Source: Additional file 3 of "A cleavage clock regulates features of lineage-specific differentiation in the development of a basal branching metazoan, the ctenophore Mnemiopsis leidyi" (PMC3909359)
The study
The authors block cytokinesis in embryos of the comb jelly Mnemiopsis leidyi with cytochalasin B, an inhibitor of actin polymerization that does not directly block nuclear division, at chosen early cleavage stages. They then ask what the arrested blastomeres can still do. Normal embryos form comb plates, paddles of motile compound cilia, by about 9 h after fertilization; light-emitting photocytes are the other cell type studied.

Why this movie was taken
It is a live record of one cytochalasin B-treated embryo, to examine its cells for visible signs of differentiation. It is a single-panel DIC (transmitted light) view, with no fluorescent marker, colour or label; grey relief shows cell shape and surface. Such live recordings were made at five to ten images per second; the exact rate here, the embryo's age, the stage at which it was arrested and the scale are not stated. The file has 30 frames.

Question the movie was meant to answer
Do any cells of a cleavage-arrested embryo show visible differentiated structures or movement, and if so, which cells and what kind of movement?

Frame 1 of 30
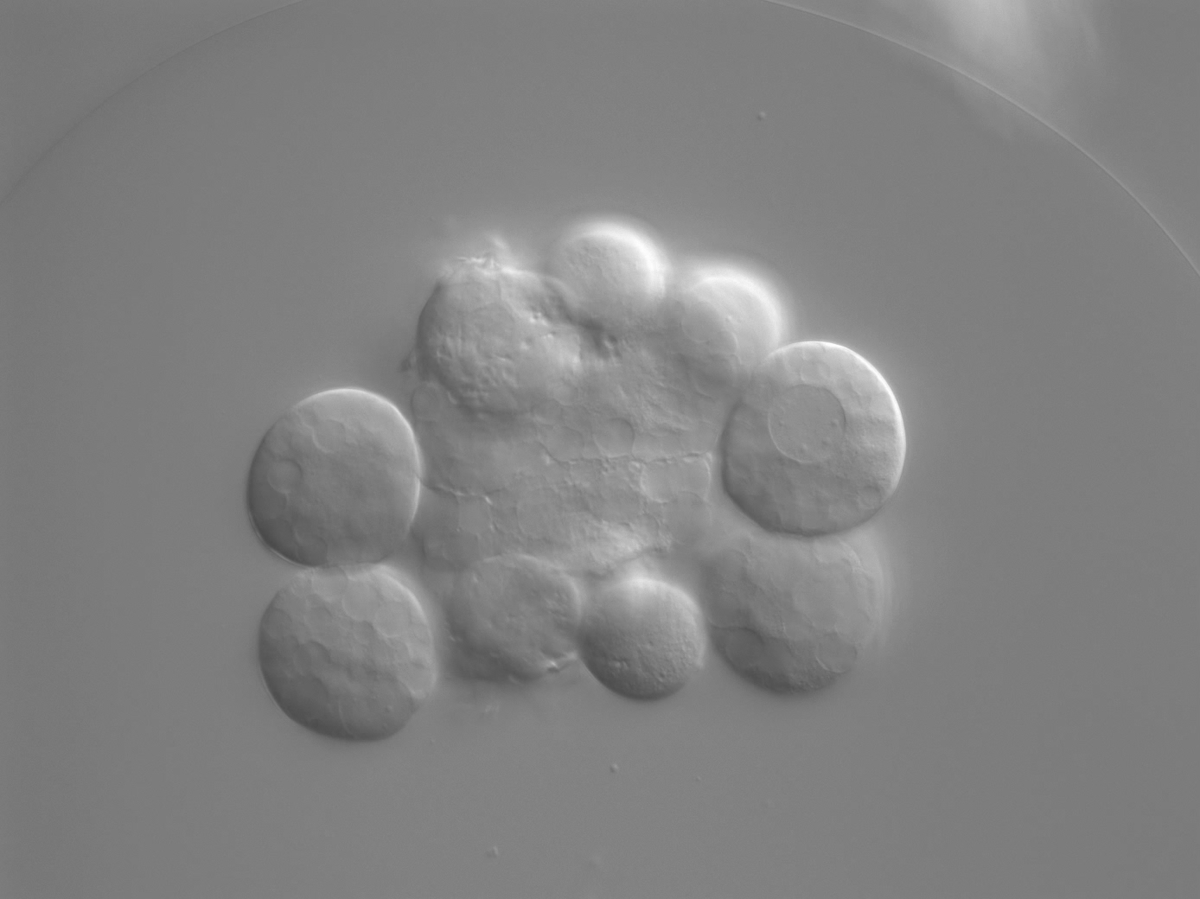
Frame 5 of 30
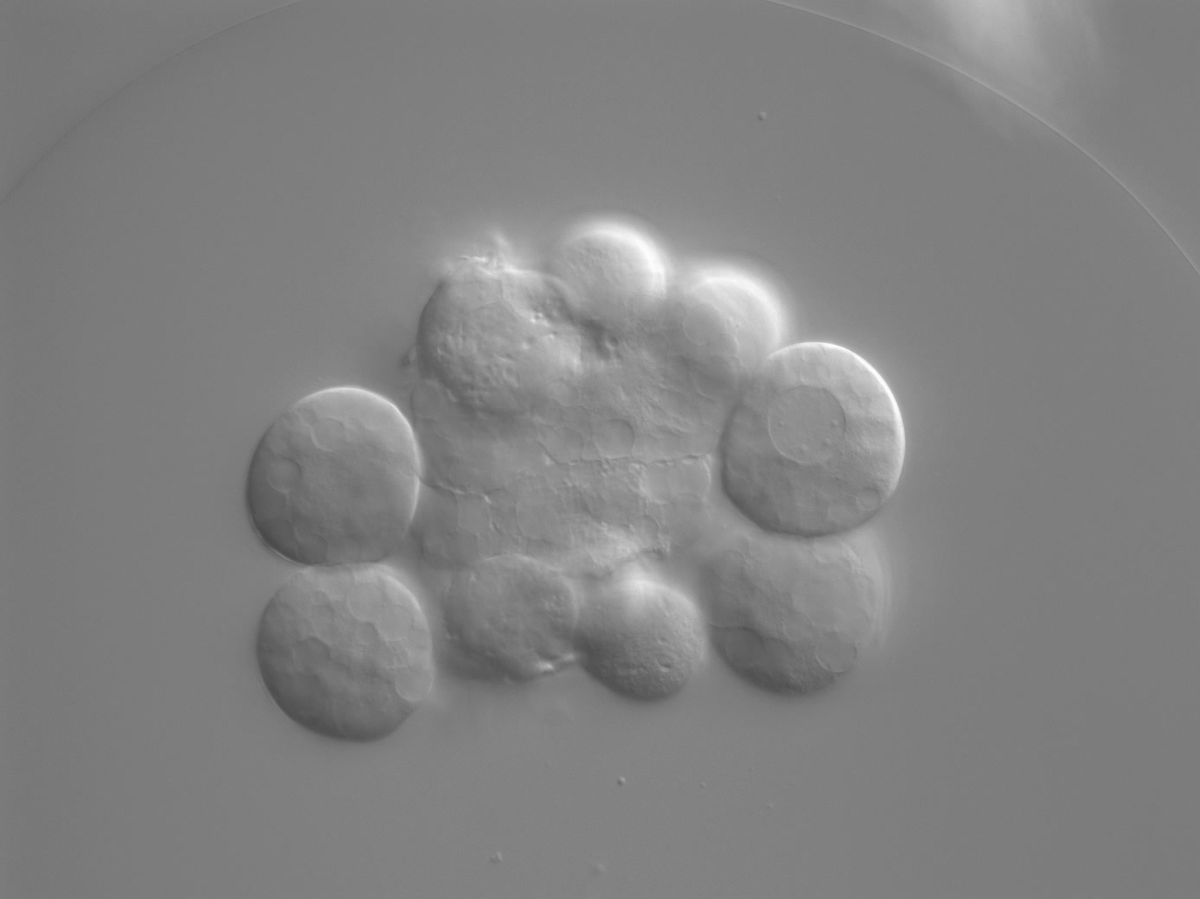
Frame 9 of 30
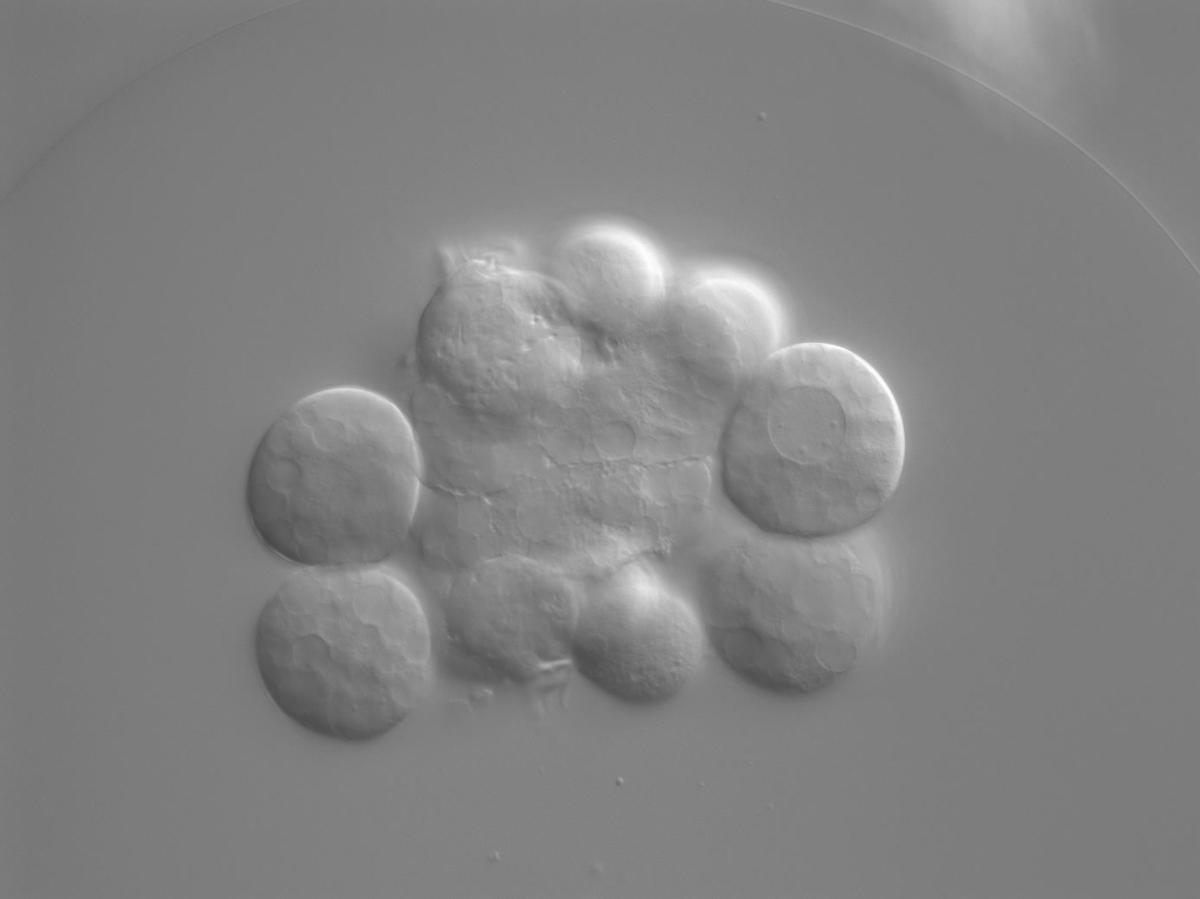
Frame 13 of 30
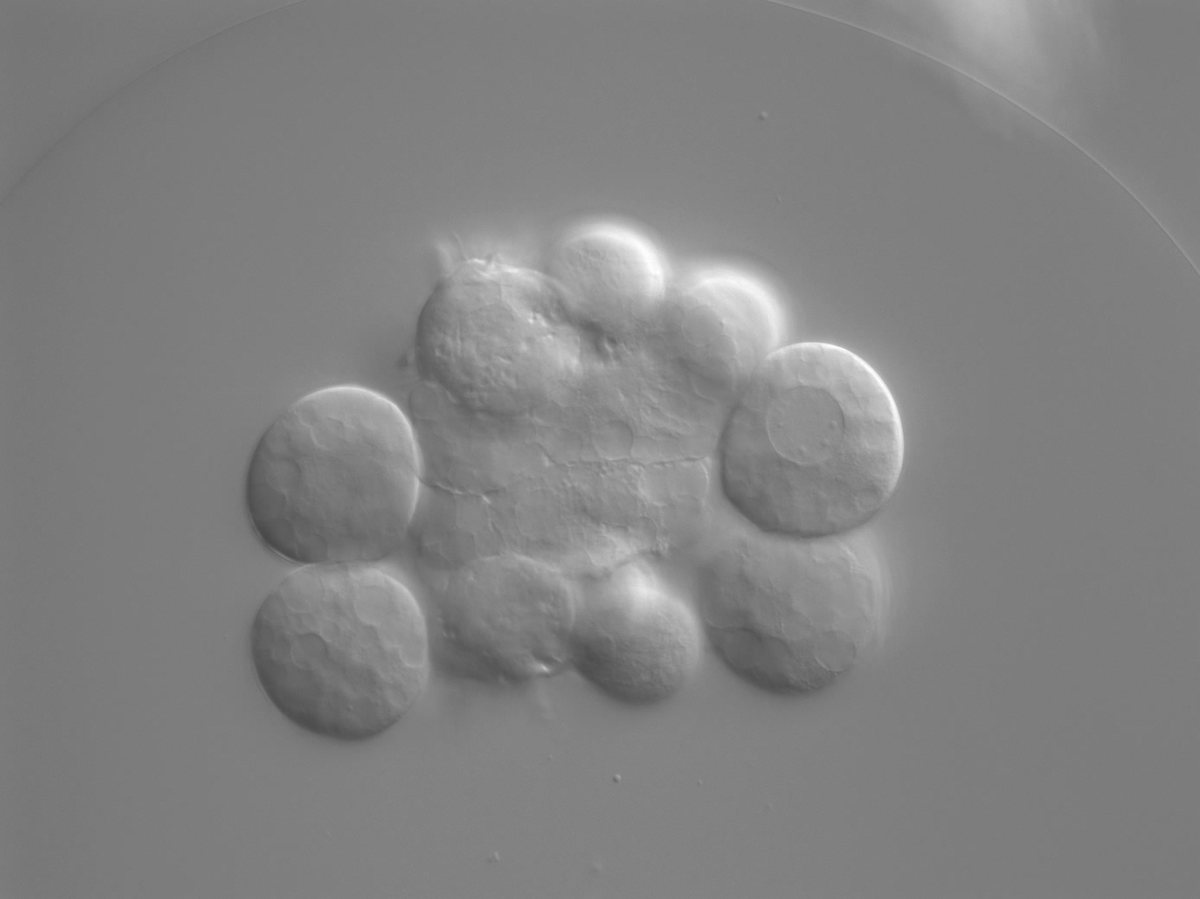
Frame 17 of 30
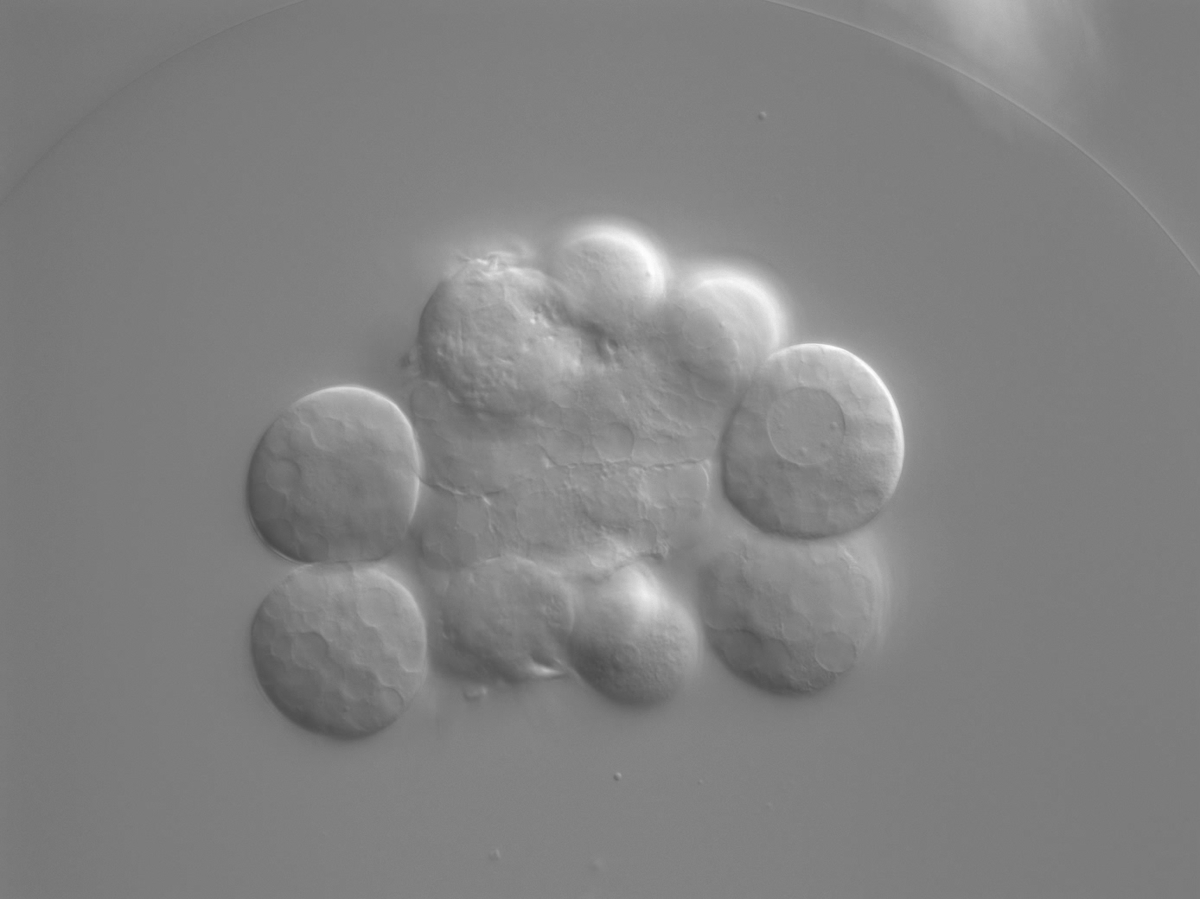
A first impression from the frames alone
Counter-rotating neighbours, one of which stops. The yolky cell turns about 20 degrees, quickly at first, and has almost stopped by about frame 25. The round neighbour turns in the opposite sense and keeps going. On both, the side facing the ciliated cell moves outward, like gears driven from between. Turning this fast, over a few seconds if the stated recording rates apply, with little outline change favours external ciliary drive over cytoplasmic reorganisation, especially as cytochalasin B impairs actin. It also means these cells are only loosely attached. The unequal stop suggests a changed contact or uneven force on the two sides.

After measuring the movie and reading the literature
Beating cilia may roll loose neighbouring embryo cells
In one arrested comb-jelly embryo, both cells flanking one ciliated cell turn in opposite senses; the left one stops after about 20 degrees while the right one rolls on faster, perhaps pushed by the cilia, although this cause was not tested.

The cause proposed here was not tested: stopping the cilia, removing the tufted cell, staining for hidden cilia and faster imaging all lie outside this clip, and the one weak coupling test came out negative. The movement itself is real.

The embryo has two comb-cell tufts, as its legend and Figure 5A say. The lower tufted cell sits between a large yolky cell and a smaller, finely granular cell. Both of these (2 of 2) turn, in opposite senses; 5 of 5 other non-tufted cells measured turn by less than 5 degrees.

The yolky cell turns clockwise on screen as a rigid body, vacuoles and all: 19-20 degrees by three samplings. It goes at about 1.2 degrees per frame at first, 0.7 in the middle, and zero after about frame 22. The method recovers known rotations and the field does not drift. The granular cell turns anticlockwise, but the first reader's in-plane picture is incomplete: granules and a vacuole cross its visible face and disappear at the right, so it rolls about a tilted axis. It advances in uneven steps, then faster after frame 22, perhaps 100 degrees or more in all (late tracks are sparse).

What drives them? The facing sides both move away from the embryo, and moving cilia occupy both gaps. A passive gear train would turn the outer cells in the same sense. Rolling along the upper neighbour would give only a fraction of the early turning. Rigid rotation does not look like streaming. An outward push from the middle cell's cilia, by touch or flow, is the best account, at about 65%.

Several results go against it. Ciliary change per frame does not predict turning, and the two cells' steps are not coupled. The left tuft was still moving when the yolky cell stopped, and the right tuft was no more active when the granular cell sped up. The small cell beside the more active top tuft barely turned. Undersampling may hide coupling, since adult comb cilia can beat at 20 Hz or more, and unequal attachment may explain the rest, but neither is shown. The stop is unexplained; the yolky cell's 16-pixel shift makes changed contact plausible.

In 2 of 2 other arrested embryos measured, no cell turned more than 1.5 degrees. The paper reports loosening and separation of comb cells; I found no turning in the passages searched. Beating sperm rotate mouse eggs (abstract only), so the principle is known. This is a real, unreported movement in one embryo, probably a simple mechanical by-product.

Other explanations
1. Hidden cilia on the turning cells themselves (about 15%). None seen on their visible edges; the paper ties comb cilia to the E lineage, but far faces are out of view and the lineage of these cells is unknown. 
2. Passive mechanical settling or release as the lower group shifts left (about 13%). The yolky cell moves left 16 px. Rolling without slip on the upper-left cell predicts about 2 deg for the 3 px moved in frames 1-10, against about 11 deg seen, and in frames 22-30 it still moves left about 5 px with no turning. The round cell's speed-up also argues against decay. A partial contribution, or the shift as cause of the stop, stays open. 
3. Friction gears through the tufted cell: excluded for a passive chain, since outer cells of a three-cell gear train turn in the same sense. 
4. Cytoplasmic streaming in a still cell (about 5%). The rigid fit to the yolky cell, vacuoles included, argues against; the round cell is less tightly excluded. 
5. Drift, focus change or tracking artefact (under 2%): drift excluded, tracking checked with synthetic rotations and time reversal.

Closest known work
Nearest opened paper: PMC3909359 (passages and figures 5 and 6). Same embryo; beating cilia, loosening and separation of cells reported. Left as new: opposite turning of the two cells flanking one tuft, and one stopping while the other continues, in one embryo. 
PMC10272528 (opened by passages): adult ctenophore combs beat at up to about 20-40 Hz, with bursts and inhibitory episodes; relevant to undersampling; no cell rotation in the passages seen. 
PMC5335560 (not opened; abstract opening in search): bound sperm beating rotates mouse eggs; same principle of a beating axoneme turning a much larger cell, different system. 
PMC11194556 (not opened; abstract in search): whole-cell rotation in early embryos by the cytokinetic ring; a different cause.

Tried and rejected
Stage drift (rejected). Rolling of the yolky cell along its upper neighbour (rate mismatch). Passive gear train (wrong sense). Stop caused by silence of the left tuft (activity does not fall). Coupling of ciliary change to turning and of the two cells to each other within intervals 1-21: none found, weak test. Over all 29 intervals the two cells anticorrelate (rho -0.55), which only restates that one stops as the other speeds up. Background particles as flow tracers: two below the embryo moved down by roughly 8-15 px in the first few frames, then drifted slightly back; too few to map flow, and an early transient is also what settling would give. Affine fit to the round cell (-67 deg) set aside, as out-of-plane rolling breaks the model; its late circle fits were unstable. A first measurement of other movies returned nothing and was rerun.

